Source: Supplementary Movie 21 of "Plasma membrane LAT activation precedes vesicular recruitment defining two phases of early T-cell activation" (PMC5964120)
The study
The adapter protein LAT is found both at the plasma membrane and in intracellular vesicles of T cells. The authors drop Jurkat T cells onto coverslips coated with anti-CD3ε antibody, which stimulates the T-cell receptor, and image signalling microclusters and vesicles at the activated surface.

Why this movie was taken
It belongs to the close-up imaging of the contact surface at later times, starting about 5 min after initial stimulation. One live Jurkat cell expresses EMTB-GFP (marks microtubules), Grb2-apple (marks active signalling microclusters) and Halo-VAMP7 (marks VAMP7-positive vesicles). No drug is stated. Imaging is TIRF-SIM, which shows only a thin layer next to the coverslip. Single panel, three colours merged. The colour key is not given for this movie: blue fits microtubules and, by the paper's usual colours, green is probably Grb2 and red VAMP7. The clock runs from 00:00:00 to 00:01:25, apparently h:min:s. Scale bar 2 µm.

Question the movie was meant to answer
How are VAMP7 vesicles, microtubules and Grb2 clusters arranged near the activated surface, and how, if at all, do their positions and movements relate to one another?

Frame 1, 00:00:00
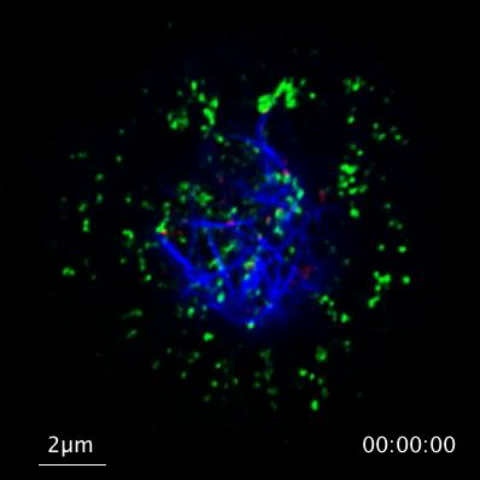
The T cell has spread on anti-CD3ε, and its engaged receptors are still signalling about five minutes in. In T cells, receptor-activated ZAP-70 phosphorylates LAT, whose phosphotyrosines recruit Grb2, so Grb2 puncta mark active signalling assemblies. VAMP7 is a vesicle SNARE known to help bring vesicular LAT to the activated surface, and microtubules are the likely tracks, with kinesin and dynein as motors. The movie asks whether these vesicles, tracks and clusters meet and move together. I take the marker identities from the paper's usual colours.

Grb2 clusters persist across a contact roughly 10 µm wide, many of them well outside the microtubule network, so an adjacent microtubule is not needed at every moment to keep a cluster assembled. Microtubules occupy the central 5–6 µm as curved, crossing filaments and bundles, probably pressed against the membrane by a centrosome drawn toward the contact, though none is identifiable; peripheral ones may lie above the thin illuminated layer. One process ends beside a large Grb2 aggregate. VAMP7 vesicles are few and dim: one sits on a filament, another abuts a Grb2 cluster at a bundle's tip, and others lie apart from any visible filament. A single frame cannot distinguish transport or docking from chance overlap.

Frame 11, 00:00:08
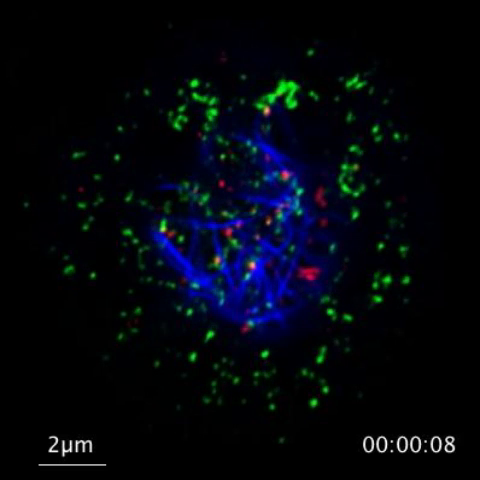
The VAMP7 compartment becomes much more visible at the contact while Grb2 signalling begins to shift outward. VAMP7 vesicles brighten about twofold where they already were, including the large patch beside the network, nearly all within 3-4 s, and then level off. They may be settling closer to the membrane, but so brief and widespread a rise could equally be a change in VAMP7 detection, and the earlier "few and dim" probably undercounted them. Grb2 clusters hold their places, yet their signal falls by about a quarter in the central 2 µm and rises by about a quarter in the outermost ring, where new puncta appear; bleaching alone would not add signal there.

The clearest meeting of all three components is at the large Grb2 aggregate. VAMP7 appears at its base by 1-2 s, and only then on the microtubule leading there, at about 4 s; that second signal is gone as the basal spot lengthens toward the track. A second vesicle could have joined the first, but none is followed along the route. The microtubule has faded by 8 s, through shortening or lifting. Another filament comes into view near the left-hand Grb2 clusters. No fusion is evident.

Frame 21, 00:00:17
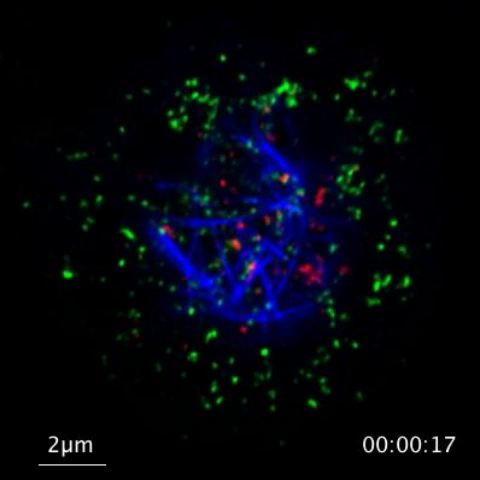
Signalling assemblies keep dissolving in the centre of the contact while the edge gains them. Grb2 in the central 2 µm is down to about 60% of its starting level, with clusters fading in place rather than moving, whereas the outermost ring is up by about 40%. The microtubules stay as bright, so general lifting of the membrane is unlikely, though faster bleaching in the centre may contribute. In Jurkat cells on fixed anti-CD3, SLP-76 is known to leave immobile receptors for internal compartments (PMC4923147), a possible parallel. The large Grb2 aggregate follows the same gradient: the arm facing the network has dimmed steadily to under 60%, while its far side holds until about 14 s. The VAMP7 vesicle at that arm fades too, with no spreading signal to indicate fusion, and need not be the cause. The filament leading there is clearer again, so its earlier fading probably reflected lifting.

Inside the network, one VAMP7 vesicle holds nearly still, then shifts roughly 0.4 µm, mostly after 13 s, and comes to overlap Grb2 between filaments. A brief pull or tethered drift could do this. Another vesicle stays on the upper bundle beside Grb2. Vesicles therefore mostly dwell.

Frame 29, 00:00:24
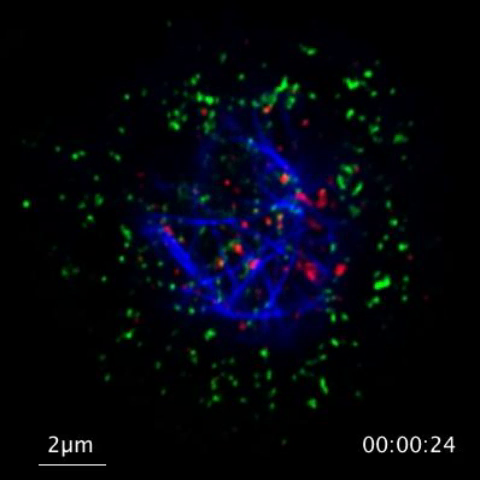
VAMP7 compartments gather where microtubules converge on the network's flank. From about 21 s a faint VAMP7 streak appears between the microtubule junction and a neighbouring vesicle, and by 24 s it is a bright, roughly half-micron element touching the filaments. It could be a tubular carrier moving in along the track or a compartment settling into the illuminated layer; no path into the site is visible. The larger VAMP7 patch below it condenses into brighter bodies, while vesicles on the upper bundle and crossing filaments mostly dwell.

VAMP7 signal also brightens again beneath the large Grb2 aggregate from about 20 s, so its earlier fading there was not lasting and is poor evidence for fusion. The aggregate's remaining Grb2 dims further and is more broken up. A far-left Grb2 cluster, which had just flared, falls to about a third of its peak by 24 s with no visible filament or VAMP7 vesicle beside it, which weakens any link between vesicle contact and Grb2 loss. Meanwhile a cluster nearer the cell edge more than doubles in brightness, so clusters turn over locally while Grb2 remains strong in the outer ring.

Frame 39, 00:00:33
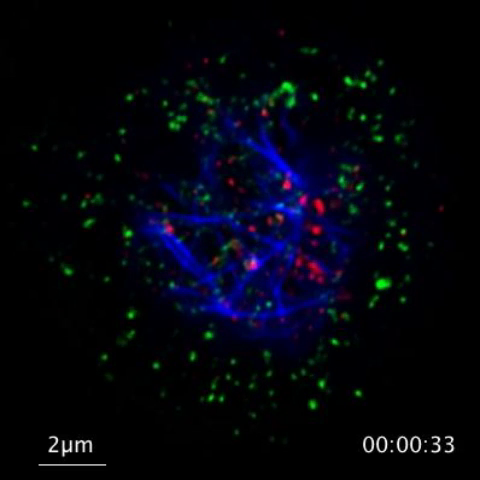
VAMP7 compartments remodel beside the microtubule convergence without leaving it, so this flank looks more like a holding area than a fast route outward. The streak there shortens to a spot still touching the junction, and a faint neighbour becomes a bright, compact vesicle by about 31 s. The larger patch below keeps its size as one main body through 33 s, with several small puncta appearing along its edge. They could be budding from it or settling into the illuminated layer.

Vesicle-Grb2 contacts change independently of position. On the upper bundle, a vesicle shifts only about 0.2 µm toward the junction, mostly around 30-31 s, as its overlapping Grb2 signal fades. Inside the network, one vesicle dims beside a Grb2 cluster, while another stays on its filament with Grb2 around it. Fusion remains unproven.

The upper bundle splays into clearer branches, and the large Grb2 aggregate reorganises into a hook. Individual outer clusters change shape, but the outermost ring keeps its gain while Grb2 in the central 2 µm is down to about 40% of its start. Signalling assemblies are therefore still being lost chiefly where the microtubules and vesicles lie.

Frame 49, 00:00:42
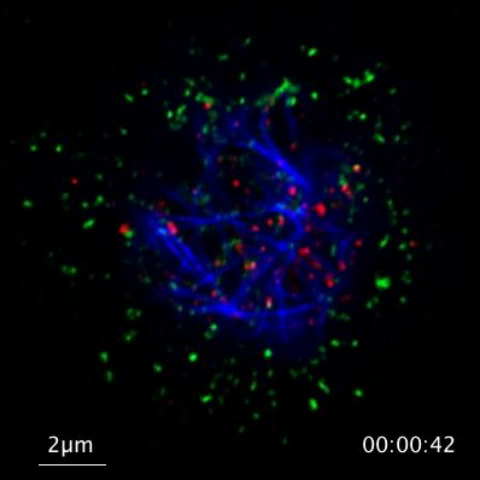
VAMP7 compartments now appear at established signalling clusters on both flanks, showing that the two can meet away from the microtubule convergence. At the left-hand Grb2 cluster, about half a micron beyond the visible bundle tip, a VAMP7 vesicle appears from about 38 s and is bright by 42 s, while the cluster stays put. A vesicle already on that bundle remains there, so it did not supply the new arrival. Descent from above the illuminated layer or travel along an unseen track are both possible. On the opposite flank, VAMP7 brightens among Grb2 clusters from about 39 s.

Inside the network, a VAMP7-Grb2 pair persists as the filament signal over it fades after about 36 s, suggesting that continuous microtubule contact is not needed to keep them together.

The larger VAMP7 patch breaks up now: its main body loses more than half its area by 35 s, stretches into a streak close beside a faint filament by 37-40 s, then resolves into separate bodies. Tension along that filament could draw it out, but membrane remodelling without it is equally possible. The large Grb2 aggregate's hook opens into a bar, with one punctum left apart, while its basal VAMP7 signal weakens.

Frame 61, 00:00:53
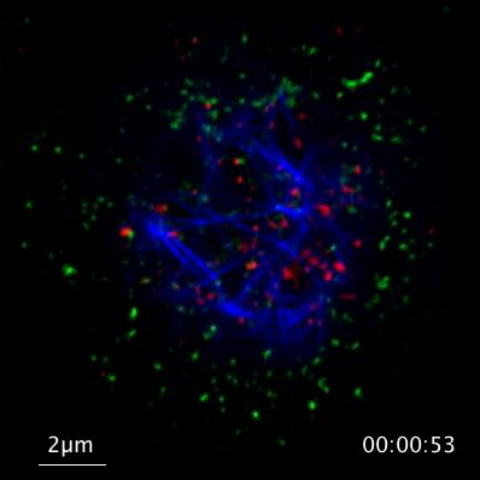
VAMP7 compartments continue to collect on the flank beside the microtubule convergence, probably by settling from above. A diffuse VAMP7 haze strengthens in a gap between filaments from about 44 s, and a compact body brightens at its edge only by 49 s. Fusion should give a bright vesicle that then spreads and fades, so this order better fits a larger, deeper compartment nearing the membrane. Around it the patch resolves into several separate vesicles, with no visible path along a filament.

Vesicle-Grb2 pairs differ in lifetime. The left-hand pair beyond the bundle tip lasts the whole interval, so that vesicle dwells, as does one inside the network. Another pair near the lower bundle fades after 49 s. In a gap without visible filaments, VAMP7 and Grb2 brighten side by side by 51 s, suggesting local co-assembly or co-descent.

Grb2 in the central 2 µm has fallen to about a fifth of its starting level, while the outermost ring remains well above its own. Across the whole contact, Grb2 loss is thus greatest in the zone of microtubules and vesicles. At single clusters the match fails: the large aggregate dims even as a filament again reaches it, but a right-hand cluster away from filaments also fragments.

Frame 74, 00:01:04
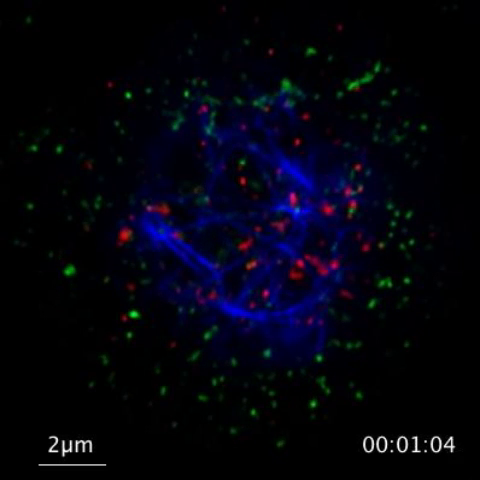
VAMP7 compartments on the flank beside the microtubule convergence link up again: several separate vesicles become an elongated streak about a micron long from about 58 s. The streak persists to 64 s without lying along any bright filament. Tubulation or close packing of vesicles could both explain it. The neighbouring body disperses around 56-58 s, then re-forms, so this pool keeps remodelling in place. Another VAMP7 element stretches toward the bright junction by 62-64 s, consistent with a short microtubule pull.

Contact with Grb2 dissolves and forms in either order. In the upper gap, VAMP7 fades from its pair by about 56 s while Grb2 remains, so that cluster does not need the vesicle to persist. On the right flank, Grb2 is present first and VAMP7 signal strengthens against it by 64 s, favouring a vesicle meeting an existing cluster. At the left-hand pair, VAMP7 stays bright as Grb2 falls to about a third.

The crossing filament dims while the lower bundle resolves into a smooth arc. The far outer Grb2 bar stays largely continuous, losing only one end piece by 64 s, whereas the central 2 µm keeps just a few clear Grb2 puncta. Signalling assemblies last longest away from the vesicle-rich centre.

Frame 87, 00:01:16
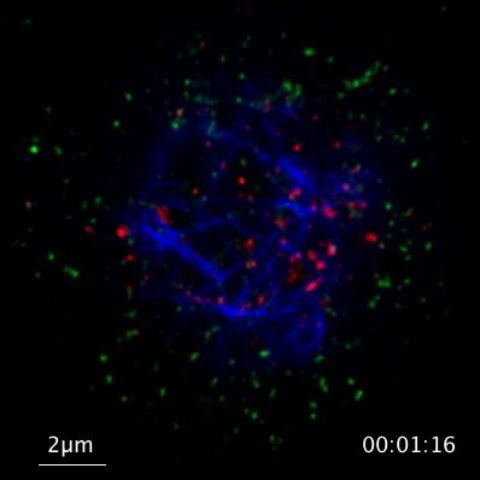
VAMP7 vesicles are separating within the flank pool while at least one travels into it. The micron-long streak branches and divides into compact bodies by 70-72 s, so it was either a tubule that fragmented or a close-packed chain that loosened. The deeper body beside it dims to a haze, probably by lifting. An elongated vesicle just outside brightens, then moves inward by about 1 µm, at roughly 0.2 µm per second around 67-70 s and more slowly after. Its path is not marked by a clear filament at first, but a faint one shows along it by about 75 s. Guided movement by a motor, ending in a tether, is therefore plausible, though being carried by a shifting filament would look similar.

VAMP7 also forms a beaded row leading into the lower bundle by 72-76 s, consistent with loading along a faint microtubule. That bundle's outer arm fades as a curled microtubule loop emerges beside it, suggesting buckling or a shift in height.

The left-hand vesicle stays as its Grb2 signal disappears, so its dwelling does not require that cluster. Conversely, Grb2 signal joins one flank vesicle by 74-76 s.

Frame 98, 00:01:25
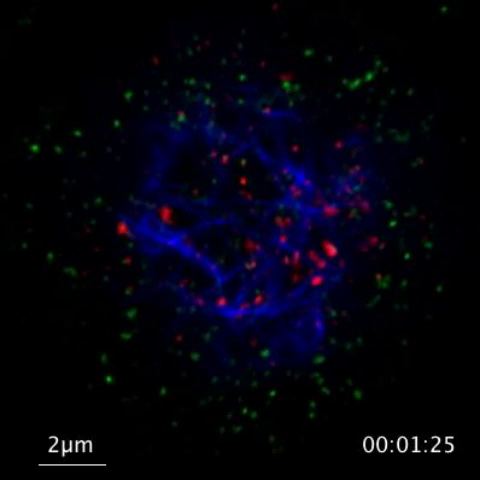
VAMP7 vesicles mostly hold their sites while microtubules reshape around them. At the left-hand vesicle, the splaying bundle tip closes much of the gap, although the vesicle itself barely moves. The lower bundle's outer arm is visible again and now runs toward the vesicle that had travelled inward, which stays bright and nearly still at its end. Microtubule growth, sliding or settling into the illuminated layer could each explain this contact.

The VAMP7 body just above the left-hand bundle tip changes from a slanted streak to a compact oval by about 79-81 s, probably a tubule retracting or turning. One flank body enlarges, while a separate body beside an outer right-flank Grb2 cluster dims by about 84 s without visible spread. The beaded row thins, leaving bright vesicles on the lower bundle and no visible procession, which weakens my loading interpretation.

Near the junction, Grb2 fades as two VAMP7 puncta resolve. In the central gap, VAMP7 instead joins a Grb2 spot. Grb2 in the central 2 µm is down to roughly an eighth of its start, while outer clusters largely persist. VAMP7 and Grb2 thus meet locally and changeably rather than moving together; fusion remains unproven.

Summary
In T cells, engaged receptors drive LAT phosphorylation, which recruits Grb2, while VAMP7 helps bring vesicular LAT to the activated surface and microtubules can serve as tracks. Here Grb2 clusters start across the whole contact, whereas microtubules and most VAMP7 vesicles stay central. VAMP7 signal roughly doubles within the first 3-4 s, through settling toward the membrane or a change in detection, then nearly levels off. Vesicles mostly dwell, with shifts of 0.2-1 µm.

Grb2 redistributes. In the central 2 µm it falls to about 60% of its start by 17 s, 20% by 53 s and 12% by 85 s, as clusters fade in place. The outermost ring rises about 60% by 24 s and is still above its start at the end. The large aggregate, its inner arm first, shrinks to a remnant. A VAMP7 pool remodels beside the microtubule convergence: it breaks up at 35 s, forms a micron-long streak at 58-64 s and divides by 72 s. A vesicle appears at a left-hand Grb2 cluster at 38-42 s and stays after that Grb2 fades by 76 s. Microtubules bend, splay and fade within seconds.

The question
Partly answered. VAMP7 vesicles share the central contact with microtubules, while Grb2 clusters extend well beyond both (0, 17 and 42 s). Within the network, after the first seconds, roughly 20-40% of VAMP7 spots lie within 0.15 µm of a Grb2 cluster, against about 4-12% for randomly shifted positions, so they meet more often than by chance. Yet either partner can persist without the other, as at the left-hand cluster and in the upper gap (56 s). Preference for microtubules is weak. Long co-transport is not seen, but a new image only every 1.75 s or so could miss fast runs. The clearest move, about 1 µm at 67-75 s, ends beside filaments and has a faint one along its path by 75 s; guidance is plausible, not shown. The movie does not establish microtubule dependence, delivery of LAT or fusion, because there is no drug, LAT label or fusion reporter, and deeper tracks are invisible.

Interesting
1. Signalling assemblies disappear from the centre, where VAMP7 membrane and microtubules lie, while the edge gains them. Signalling may wind down centrally through Grb2 release or internalisation and be renewed at the edge; in other T cells new receptor microclusters form at the edge and sustain signalling (PMC4923147). The gradient is fairly certain, because bleaching alone cannot raise the outer ring, but stronger central illumination could exaggerate it and VAMP7's role is a guess. Test with bleaching controls, phospho-LAT staining and VAMP7 knockdown.

2. The flank VAMP7 pool repeatedly switches between streaks and compact bodies. It could be a tubulating endosomal compartment that sorts cargo near the convergence. The remodelling is fairly certain, but true tubulation is not. Test with faster volumetric imaging, recycling and late-endosome markers, and correlative electron microscopy.

3. The left-hand vesicle dwells for more than 40 s beyond the bundle tip, outlasting its Grb2 signal while the tip approaches. Something other than Grb2 or a visible microtubule may tether it, such as cortical actin or SNARE docking. The dwelling is certain, the tether a guess. Test with actin imaging, acute nocodazole or latrunculin, and pH-sensitive VAMP7 to detect fusion.

